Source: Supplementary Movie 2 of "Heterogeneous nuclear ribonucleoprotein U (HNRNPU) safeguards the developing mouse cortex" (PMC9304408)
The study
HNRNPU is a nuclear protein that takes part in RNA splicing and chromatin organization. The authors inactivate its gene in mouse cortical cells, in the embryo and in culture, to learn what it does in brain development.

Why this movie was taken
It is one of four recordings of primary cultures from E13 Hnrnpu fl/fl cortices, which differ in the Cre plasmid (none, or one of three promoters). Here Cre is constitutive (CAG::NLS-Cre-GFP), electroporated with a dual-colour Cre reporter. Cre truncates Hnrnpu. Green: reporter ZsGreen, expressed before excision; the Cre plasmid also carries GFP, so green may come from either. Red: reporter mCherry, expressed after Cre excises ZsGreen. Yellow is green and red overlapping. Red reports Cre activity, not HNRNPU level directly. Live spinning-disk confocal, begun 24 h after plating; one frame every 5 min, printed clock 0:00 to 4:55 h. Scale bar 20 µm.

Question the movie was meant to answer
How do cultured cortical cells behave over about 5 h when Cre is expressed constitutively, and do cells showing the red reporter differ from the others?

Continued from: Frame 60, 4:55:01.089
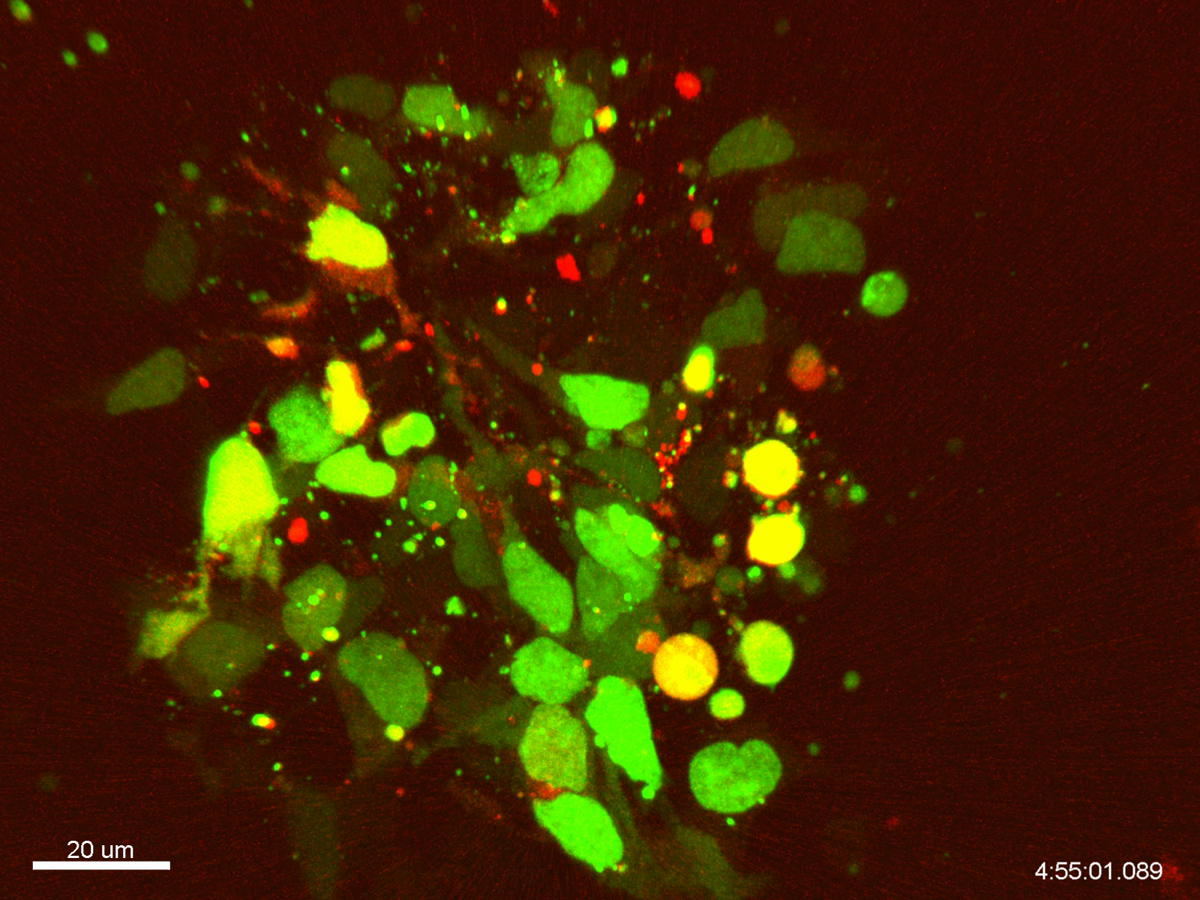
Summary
Cultured cortical cells migrate by extending a process, then squeezing the nucleus into it. Cre truncates floxed Hnrnpu and separately switches the reporter, so mCherry marks Cre activity, not protein loss; existing HNRNPU may persist. ZsGreen/GFP sits mostly in nuclei here but fills whole cells without Cre, so many mCherry-negative cells probably carry Cre-GFP. At 0:00 mCherry cells are already spread and branched. One retracts and fragments from about 0:10 to 1:10, probably by apoptosis. Another moves its nucleus forward (0:50–1:20), reverses by 1:45 to reach the bright sphere, and vanishes at 2:00, by death or loss of focus. A ZsGreen/GFP-bright cell divides (1:15–1:35), so cycling progenitors are present. A lower recombined cell migrates to the right-hand column by 2:55; ZsGreen/GFP floods out of its nucleus by 3:15, its processes bead by 3:35 and it splits into two spheres by 3:50. The upper-edge cell gains mCherry steadily from 0:00 to about 3:00, makes a two-stroke nuclear jump by 3:15 and survives, changing polarity repeatedly. Below the spheres, another recombined cell leaks nuclear signal by 4:30 and breaks up by 4:45; one below the upper-edge cell retracts and fragments by 4:55. ZsGreen/GFP-only cells mostly move and deform intact, though one turns ragged at 1:05 and another breaks up from 3:20.

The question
The movie answers it partly. It shows that cells with constitutive Cre can polarize and migrate, then round up or fragment within an hour or so. Recombined cells seem to collapse more often: compare the intact mCherry cells at 0:00 and 2:55 with the rounded double-positive spheres and the broken process at 4:55. Yet the upper-edge cell survives, and some ZsGreen/GFP-only cells also die. Those cells are not a clean control, because most probably carry Cre. In the companion recordings most Tbr2- and Ta1-Cre mCherry cells keep their shape for five hours, but one Ta1-Cre cell is lost and some no-Cre cells also round up or fragment. Few cells, overlapping focus and no death or HNRNPU marker prevent a firm comparison. Cre toxicity, plasmid load and light stress remain possible: Cre acting on multiple loxP copies in neural progenitors can itself cause microcephaly (PMC3091857). Cre in wild-type cells is the missing control.

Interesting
1. Nuclear signal escapes before the body breaks. In the right-hand-column cell ZsGreen/GFP fills the processes by 3:15, about 25 minutes before it becomes bilobed; in the tapered cell it does so by 4:30, 5 minutes before lobing. Early nuclear-envelope leakage in apoptosis would explain this. I am moderately sure. A live caspase-3/7 sensor with an envelope marker, with and without caspase inhibitor, would test it.

2. The right-hand-column cell yields two similar spheres that touch again at 4:10, then stay round to 4:55. Apoptotic splitting is most likely, but envelope breakdown followed by failed division would fit the timing, and HNRNPU is reported to stabilize kinetochore–microtubule attachment (PMC4755543). I am unsure. Labelled histone and tubulin would reveal spindles or condensed fragments; FUCCI would give the cycle stage.

3. The upper-edge cell repeatedly swaps leading and trailing processes, and its nucleus jumps only sometimes (3:15, but not after the 4:25 swelling). Unstable polarity might reflect crowding, absent radial guidance or Cre. The reversals are clear, their cause is not. Imaging the centrosome and myosin II in sparse and dense cultures, with controls, could separate these.

